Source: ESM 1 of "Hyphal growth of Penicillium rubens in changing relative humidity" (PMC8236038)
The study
The authors put dry-harvested spores of the indoor mold Penicillium rubens (CBS 401.92) on porous gypsum containing nutrients, in a small chamber at 23 °C, switch the relative humidity (RH) repeatedly between just below 100% (wet) and a lower value (dry), and follow single hyphae by video microscopy.

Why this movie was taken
It is the case study of how hyphae behave in the set-up. Left panel: grayscale microscope view of the gypsum surface through the transparent lid, with no fluorescent marker; the gypsum was colored with black iron oxide for contrast. Right panel: RH (%) against time (h), drawn as the movie advances. The chamber is wet for the first 32 h, then alternates between 6 h dry (75% RH) and 8 h wet. Images were taken every 1 h. There is no scale bar; the paper used two magnifications (field 0.84 × 0.63 mm or 0.4 × 0.3 mm) and does not say which one this is.

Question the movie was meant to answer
What do the hyphae do, in length, shape and position, as the humidity is switched between wet and dry, and with what timing relative to each switch?

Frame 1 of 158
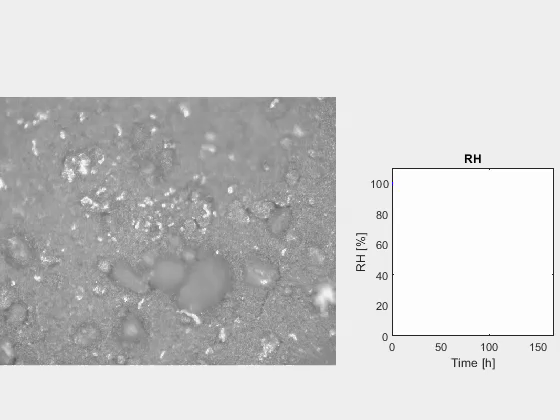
Penicillium rubens has been seeded here as dry conidia on nutrient-laden porous gypsum, a stand-in for a damp indoor wall. In such molds generally, a dormant conidium takes up water, swells and pushes out a germ tube. This becomes a hypha that extends only at its tip, where vesicles deliver new membrane and wall material while turgor pushes the soft apex outward. Both turgor and nutrient uptake depend on water drawn from the substrate and air, so switching from nearly 100% to 75% RH should lower the water potential sharply, pull water out of the hyphae and challenge the tips most. The experiment asks whether hyphae stop, shrink or die in each dry spell, and whether the old tips resume or new ones take over on rewetting.

At the start the chamber is wet, with the RH trace just beginning near 100%, and the fungus has no visible mycelium: no filaments cross the surface or rise from it. Conidia are only about 3 µm across, so some of the small bright grains and clumps may be spores, but without a marker they cannot be told from mineral grains. The smooth, blurred ovals are probably pores or relief in the gypsum. Any spores present are presumably hydrating, which this frame cannot show.

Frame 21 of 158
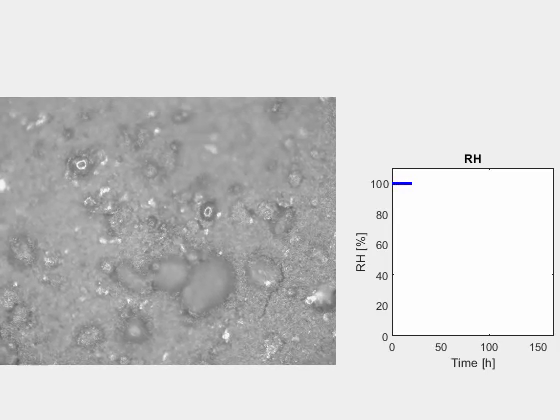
Through the first 20 h near 100% RH, the fungus still shows no germ tube or hypha, while its substrate takes up water. Many bright grains fade, mostly by about 10 h, and dark, rounded spots appear in their place. Two of these spots gain a bright central ring that becomes clearer over the following hours. They are probably liquid droplets reflecting the lamp, since even at the higher magnification they look too wide for swollen 3 µm conidia. Nutrient salts or sugars may be dissolving in absorbed vapour, giving spores local water and food. Wetting of spore clumps, which makes them scatter less light, could also contribute.

That makes my earlier suggestion that bright grains may be spores less secure. The thin dark line in the gypsum was there from the start, so it is a crack rather than a hypha. Conidia are presumably still hydrating and restarting metabolism, or germinating below what this view resolves.

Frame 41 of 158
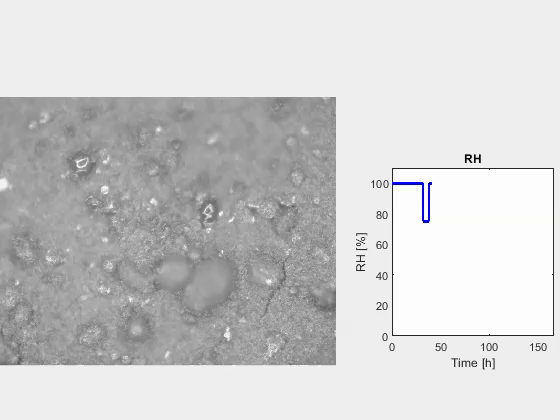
The first fungal growth probably begins just before the first dry spell. A short, bright rod appears beside a granular clump near the crack at about 28 h, still wet, and lengthens hour by hour to about 30 h. A newly lit mineral edge would not extend like this, so it is probably a germ tube. It then keeps nearly the same end through the dry spell and early rewetting. Because it stopped about 2 h before RH fell at about 32 h, drying alone cannot explain its arrest.

Drying then probably pulls water from the substrate and from any germinated spores. The two presumed droplets keep smooth rings to about 34 h, but the rings are angular by 35 h and stay so at 40 h, about 2 h after rewetting. Evaporation could have concentrated dissolved nutrients until they crystallised or reshaped the liquid, so the fungus would face a low water potential.

A second short segment, faint beside one droplet at 35 h, is clearer by 39–40 h, after rewetting. It may be another germ tube, but is still too short to show sustained tip extension.

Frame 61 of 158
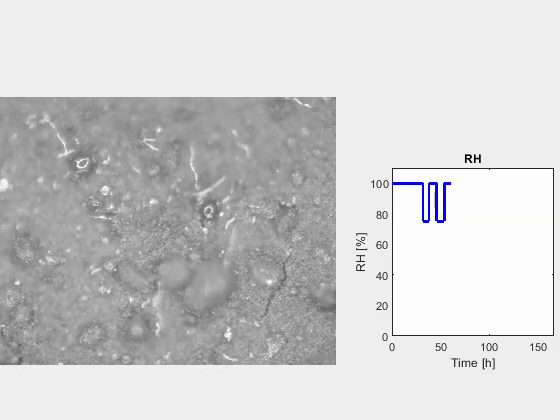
*P. rubens* now has recognisable hyphae whose growth follows the humidity. From 40 to 45 h, in the wet phase, the curved filament beside a droplet extends steadily to about three times its length, and more segments appear. In the image where RH falls, at about 46 h, that filament loses its newest part, about 40% of its visible length, and stays at the shorter length to 60 h. Its tip may have died or gone out of focus for good. In other work most *P. rubens* hyphae took up a death stain after 105 min at 75% RH (PMC4988216). During the dry spell, about 46–54 h, other segments shift or vanish and none clearly lengthens.

After rewetting, extension returns. A faint filament above one droplet ends in nearly the same place at 47 and 53 h, then lengthens from about 55 h and has more than doubled by 59 h. The advance continues from its old end, so this tip probably survived 8 h of dryness and restarted within about 2 h, once water uptake restored turgor and vesicle delivery. A blurred neighbour elongates too, and soft streaks are probably aerial hyphae out of focus.

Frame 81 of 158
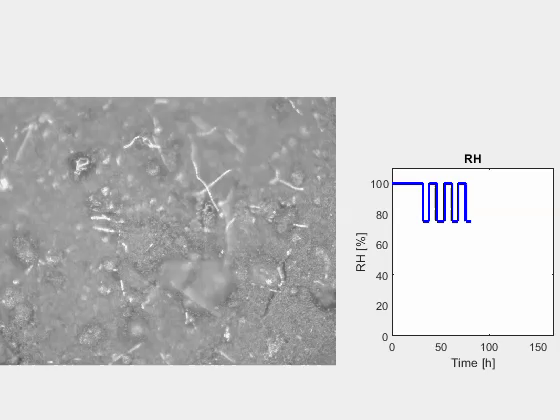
*P. rubens* now extends in pulses, almost entirely while wet. During dryness at about 62–68 h, the oblique arm of the fork above one droplet sharpens and its visible length shrinks by about a sixth. It is back to full length by 67–68 h, and the same end then extends from about 69 to 74 h, so this tip pauses and restarts. Water loss probably lowers turgor and shrinks the wall, and restored turgor lets vesicle delivery become wall expansion again. New segments also appear beside the clump and higher up.

Drying also moves hyphae. The filament joining a clump to the other droplet is lost from view by 63 h, returns in nearly the same place by 68 h, and is gone again by 77 h, after RH falls at about 76 h, so it probably bends out of focus rather than dying. The straight piece crossing the fork from 78 h, during dryness, is thus more likely an aerial hypha dropping into focus than new growth.

Between 71 and 75 h a slightly blurred hypha grows steadily across the lower edge of the large ovals, making them look angular, and its advance stops as drying begins.

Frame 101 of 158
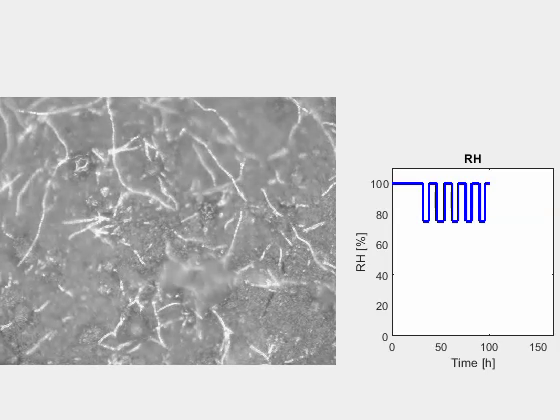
*P. rubens* is turning from scattered hyphae into a sparse network while drying repeatedly displaces its filaments. The hypha from the clump to the ringed droplet, lost in dryness, is back by 81–82 h, around the return of RH, and reaches past the droplet by 87 h. From 86 h short side branches emerge beside the droplet and lengthen to about 89 h, one with a hooked end. The main hypha's far part disappears around the fall in RH at about 90 h. By 97 h, about an hour after rewetting, a long strand leaves the same bend beside the droplet in a new direction, and a similarly long filament appears nearby. That is too much length for an hour of tip extension, so aerial hyphae are probably regaining turgor and swinging into focus; growth late in the previous wet phase could account for some added length.

Old tips behave differently. The hooked filament stops and pulls back slightly while dry, then extends from its old end from about 97 h. Beside the clump, one oblique hypha lengthens between 83 and 87 h but its end then stays put through dryness and to 100 h, while neighbouring segments appear.

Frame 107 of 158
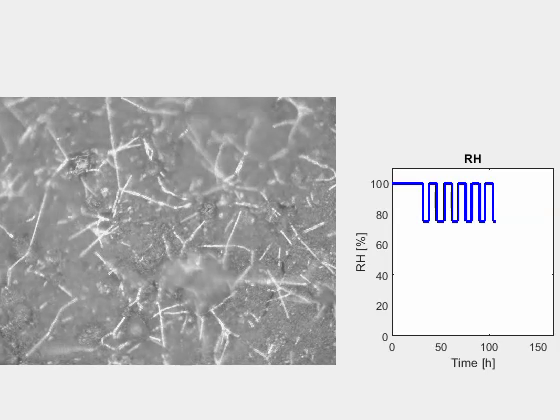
The *P. rubens* network goes from tip growth late in the wet phase to arrest and collapse once drying starts. From 100 to 102 h, the hypha running from the fork toward the centre moves its end steadily forward. Another hypha, above the blurred oval, lengthens until 103 h and acquires a sharp bend. Such hour-by-hour advance fits turgor-driven tip extension and supports late-wet growth as a source of the extra length seen earlier.

RH falls at about 104 h, and by that image filaments have already moved. An arc right of the central crossing disappears while a long strand appears pointing another way, then largely fades by 105 h, so it is probably an aerial hypha swinging through focus. By 106 h many hyphae look straighter, some with kinks, and crossing filaments sharpen near the crack, probably sagging onto the gypsum as they lose turgor. No tip clearly advances in these first dry hours. The ringed droplet becomes jagged and textured, consistent with evaporation.

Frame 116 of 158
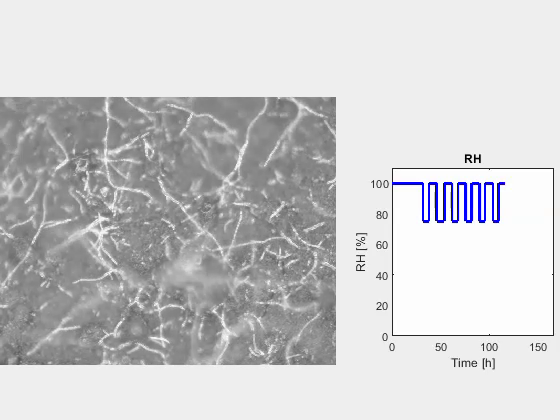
The *P. rubens* network goes from arrest to renewed tip growth, with a short lag. From 106 to 108 h, still dry, the straight hyphae show no elongation. Hyphae begin to move at 109 h, one image before the trace rises at about 110 h, so trace and images may be offset by up to an hour. By 110 h many hyphae look curved and softer, and the ringed droplet is smoother. Rapid rehydration probably restores turgor and shape before growth machinery recovers.

Below the granular clump, a stub of a side hypha is visible by 111 h and extends steadily from 112 to 115 h, by roughly 10 or 25 µm per hour depending on the magnification. Its start 1–2 h after rewetting puts a bound on the lag. Many short curved segments emerge near the crack, probably new branches.

A long strand also appears over the old oblique hypha above the blurred oval between 113 and 115 h. It gains two to three times the side hypha's length per hour, so it is probably an aerial hypha coming into focus. The fork hypha's far part leaves focus on rewetting, so it cannot show whether its tip stays stopped.

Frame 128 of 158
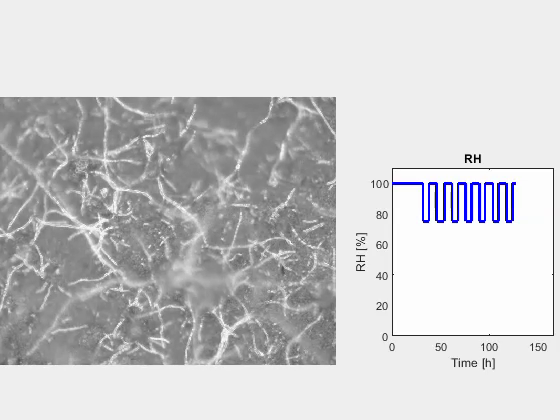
The *P. rubens* network finishes a wet-phase growth pulse, passes through another dry cycle with reversible changes of shape, and begins to grow again. Until 117 h several tips still extend, including a branch near the base of the side hypha below the granular clump and a hypha left of the ringed droplet.

The side hypha itself, which had already stopped, is curved at 117 h, straight in the image where RH falls at about 118 h, and curved again by 125 h, just after rewetting. The hypha left of the droplet shortens in view by about a fifth by 121 h and regains that length by 125 h. Water loss probably shrinks the wall and lowers turgor, and rehydration restores both. Straightening with shortening fits wall contraction or tension better than limp drooping, although tilt out of focus could mimic some of the loss.

Aerial hyphae move at the same switches. A long diagonal strand below the clump sharpens and straightens on drying, then arches and blurs on rewetting. By 127 h another broad strand stretches from the clump to the field edge, probably swung into view. At 127 h one short filament, whose end was fixed while dry, is just starting to lengthen.

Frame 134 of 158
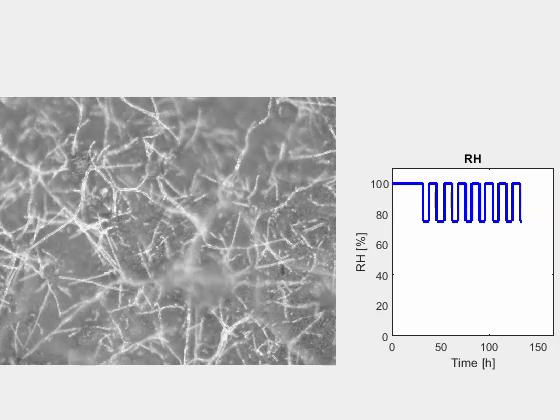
The *P. rubens* network goes from a short lag into a burst of growth, and then deformation as drying returns. Below and left of the clump, the short filament whose end stayed fixed through the dry spell keeps lengthening hour by hour from 127 to 130 h, so an old tip probably resumed within about 3 h of rewetting at about 124 h. By 130 h side hyphae have multiplied, and one near the clump's lower strand keeps advancing away from it through 132 h. Another side branch appears at 130 h and lengthens until 132 h. The side hypha that straightened in the dry spell does not extend again, so tips differ in whether they restart. The lag fits growth machinery recovering more slowly than turgor, probably because tips must re-establish vesicle delivery or new branch apices must form.

Between 129 and 130 h, a long strand appears from the ringed droplet through the clump toward the field edge, too much for an hour of tip growth. An aerial hypha probably dropped into focus, and since RH was steady, such shifts do not always need a humidity switch.

RH falls at about 132 h, and by 133 h many hyphae look straighter and more angular, consistent with water loss. Whether growth has fully stopped is not yet clear.

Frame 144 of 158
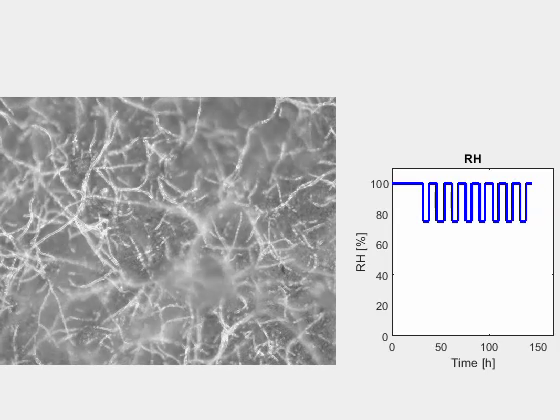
The *P. rubens* network goes through a full dry spell without visible growth, then recovers its shape quickly on rewetting. This settles the question left open at 133 h: through 136 h many hyphae stay straight and angular, and none clearly lengthens. The end of a side branch left of the clump even pulls back toward its base by 136 h.

RH returns to 100% at about 138 h. Within the next 2–3 h the thick strand running from the fork toward the centre arches and blurs, as if lifting, while the network below the central tuft softens. Water uptake probably re-expands walls and restores turgor.

That side branch regains its pre-dry end by 139 h and advances beyond it from 140 h, faster each hour to 142 h. This is a clear case of an old tip surviving about 6 h at 75% RH and restarting about 2 h after rewetting. By 143 h more short, curved filaments are visible below the granular clump and left of the tuft, probably new or newly extending branches, although refocused aerial hyphae could add to them. Several straight hyphae near the crack keep nearly the same ends, so not every tip has restarted.

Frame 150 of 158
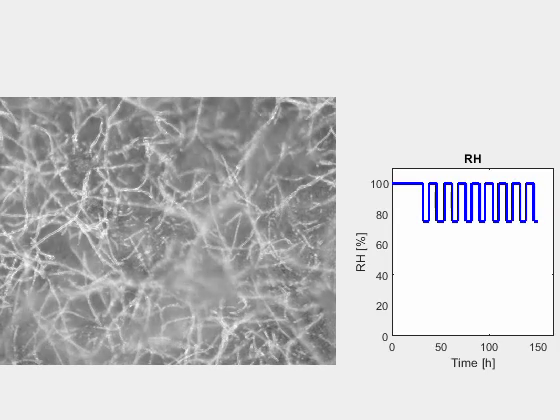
The *P. rubens* network makes another wet-growth push, then deforms as drying begins. From 143 to 146 h, a branched hypha left of the clump's lower strand lengthens into the open gap, and short curved filaments multiply below the clump and left of the tuft. This again fits turgor-driven extension by active apices, some probably newly formed.

RH falls at about 146 h, and the change builds up over about 3 h. Many hyphae remain curved through 148 h and the arched strand into the tuft persists. By 149 h the arch and the bright clump lose definition, and straighter, crossing hyphae become prominent. In the preceding cycles, too, the network was about half-way to its dry shape an hour after the fall in RH and reached it after about 3 h, so the denser mycelium is not clearly drying more slowly. The gradual change probably follows water leaving the gypsum, the air and the hyphae. One hypha below the clump still gains some length between 146 and 147 h and then stops, so growth may outlast the switch by about an hour, although overlapping aerial hyphae limit this reading.

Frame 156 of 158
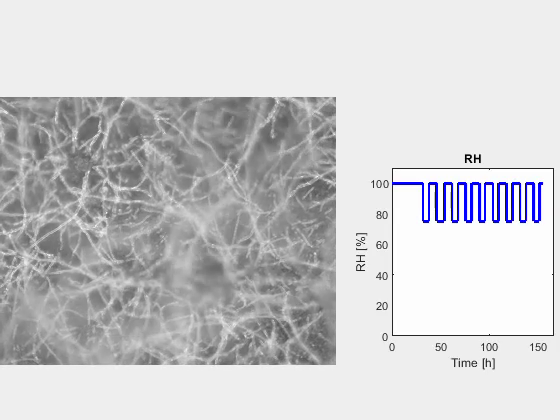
The *P. rubens* network finishes another dry spell without visible tip extension, then rehydrates without yet resuming clear growth. From 149 to 151 h most hyphae keep their positions and ends, so any growth after the fall in RH had probably stopped. Small shifts continue below the central tuft, where the haze of out-of-focus hyphae starts to open by 151 h. The dense mat may still be losing water and settling.

RH returns to 100% at about 152 h, and around that switch hyphae rearrange again. By 153–154 h a curved strand reaches the crossing above the tuft and another arches toward it from above, while much of the network softens by 155 h. Water uptake probably re-expands walls and lifts aerial hyphae, so these strands are more likely repositioned than newly grown. With no sustained tip advance about 3 h after rewetting, the view again fits turgor and shape recovering before extension, although overlap could hide short new branches.

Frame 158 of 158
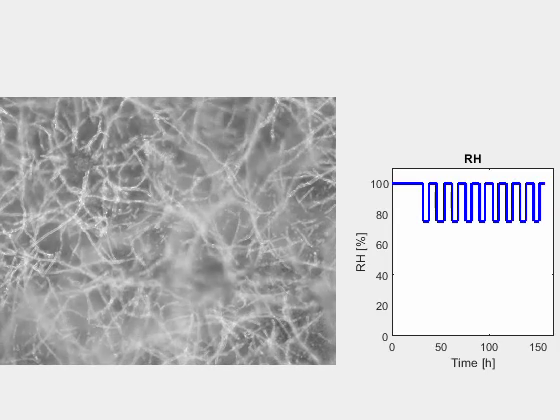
The *P. rubens* network ends about 5 h after rewetting, still changing shape more clearly than length. Between 155 and 157 h, the curved strands around the crossing above the central tuft shift slightly, and hyphae in the lower mycelium blur further, consistent with rehydrated aerial hyphae lifting out of focus. The short filaments near the crossing and toward the field edge keep much the same ends. A few extra faint strands beside the crossing by 157 h could be new branches, but repositioned aerial hyphae would look the same.

In earlier cycles followed tips restarted about 1–3 h after rewetting, so the lack of clear extension here means either slower growth or, more probably, growth hidden by the haze of overlapping hyphae. Across the switches, hyphae deform over about 3 h on drying, recover most of their shape within 1–2 h of rewetting, show no sustained extension once dry, and grow when wet. That pattern suggests water uptake is necessary but not sufficient: tips probably must rebuild polarity and vesicle delivery, or new branches form. Some old tips plainly restarted and others never did; what fraction dies remains unresolved.

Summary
*Penicillium rubens* grows by tip extension, which needs turgor and vesicle delivery, so its growth depends on water. In the first 32 h near 100% RH, bright grains faded, probable droplets appeared, and one probable germ tube lengthened at about 28–30 h. Recognisable hyphae extended from about 40 h, in the wet phase after the first dry spell. Nine dry spells occurred in all, beginning at about 32, 46, 62, 76, 90, 104, 118, 132 and 146 h; the second lasts about 8 h in the trace, the others about 6 h.

On drying, filaments straightened, shortened in view, shifted or left focus, and sustained extension stopped. On rewetting they regained most of their shape within 1–2 h, probably as turgor returned and walls re-expanded. Tips that could be followed extended again about 1–3 h after rewetting, for example from 55, 69, 111, 127 and 140 h. Scattered hyphae had become a sparse network by 100 h and a dense, partly aerial mycelium by 157 h. The network therefore built up mainly in wet-phase pulses, although refocused aerial hyphae add to the apparent gain.

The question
The movie answers most of this. Length: sustained extension was seen only while wet, starting 1–3 h after rewetting (frames 56–60, 70–75, 112–116, 128–131, 141–143), at very roughly 5–15 or 10–30 µm per hour depending on the magnification. None was clear once hyphae had dried (frames 64–67, 107–109, 121–124, 136–138); one hypha gained a little in the first hour after the fall at 146 h. Some old tips restarted from their dry-phase ends (frames 56–60, 70–75, 97–101, 128–131, 141–143), while others did not (one shortened at frame 47, another unchanged at frames 125–131). Shape: hyphae straightened or kinked on drying and curved again on rewetting (one side hypha, frames 118–126). In the cycles from 76 h on, the change was about half complete an hour after RH fell and complete after about 3 h. A few straight hyphae lost about a sixth to a fifth of their visible length and regained it (frames 63–69, 119–126). Position: aerial strands swung or left focus around switches (frames 62–69, 82–98, 104–106), occasionally at steady RH. Hourly images, an offset of up to about an hour between trace and images, a single focal plane and overlap limit the timing, and tilting could mimic part of the shortening.

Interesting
1. Drying straightened and shortened hyphae instead of simply making them droop, and both changes reversed. Walls may contract and come under tension between anchor points. I am fairly sure of the shape change but not of the cause. Fast z-stacks of wall-stained hyphae, living and killed, would separate passive wall shrinkage, turgor loss and tilting.

2. Tips differed: some restarted from the same end after 6–8 h at 75% RH, others never did while side hyphae grew nearby. In other work, most *P. rubens* hyphae on filters took up a death stain after 105 min at 75% RH, and none regrew after a week (PMC4988216), so restarting here is notable. Gypsum may hold water or dry hyphae more slowly, which is a guess. Confidence is good for restart in a few hyphae, low for the fraction. A viability dye and a labelled polarity marker, across dry spells of different lengths, would test this.

3. Probable droplets, one close to an early hypha, became angular in the first dry spell. They could be deliquescent nutrient pockets that help spores or hyphae. Their identity is uncertain and a benefit is a guess. Spore-free and nutrient-free gypsum controls, plus mapping of germination sites, would test it.

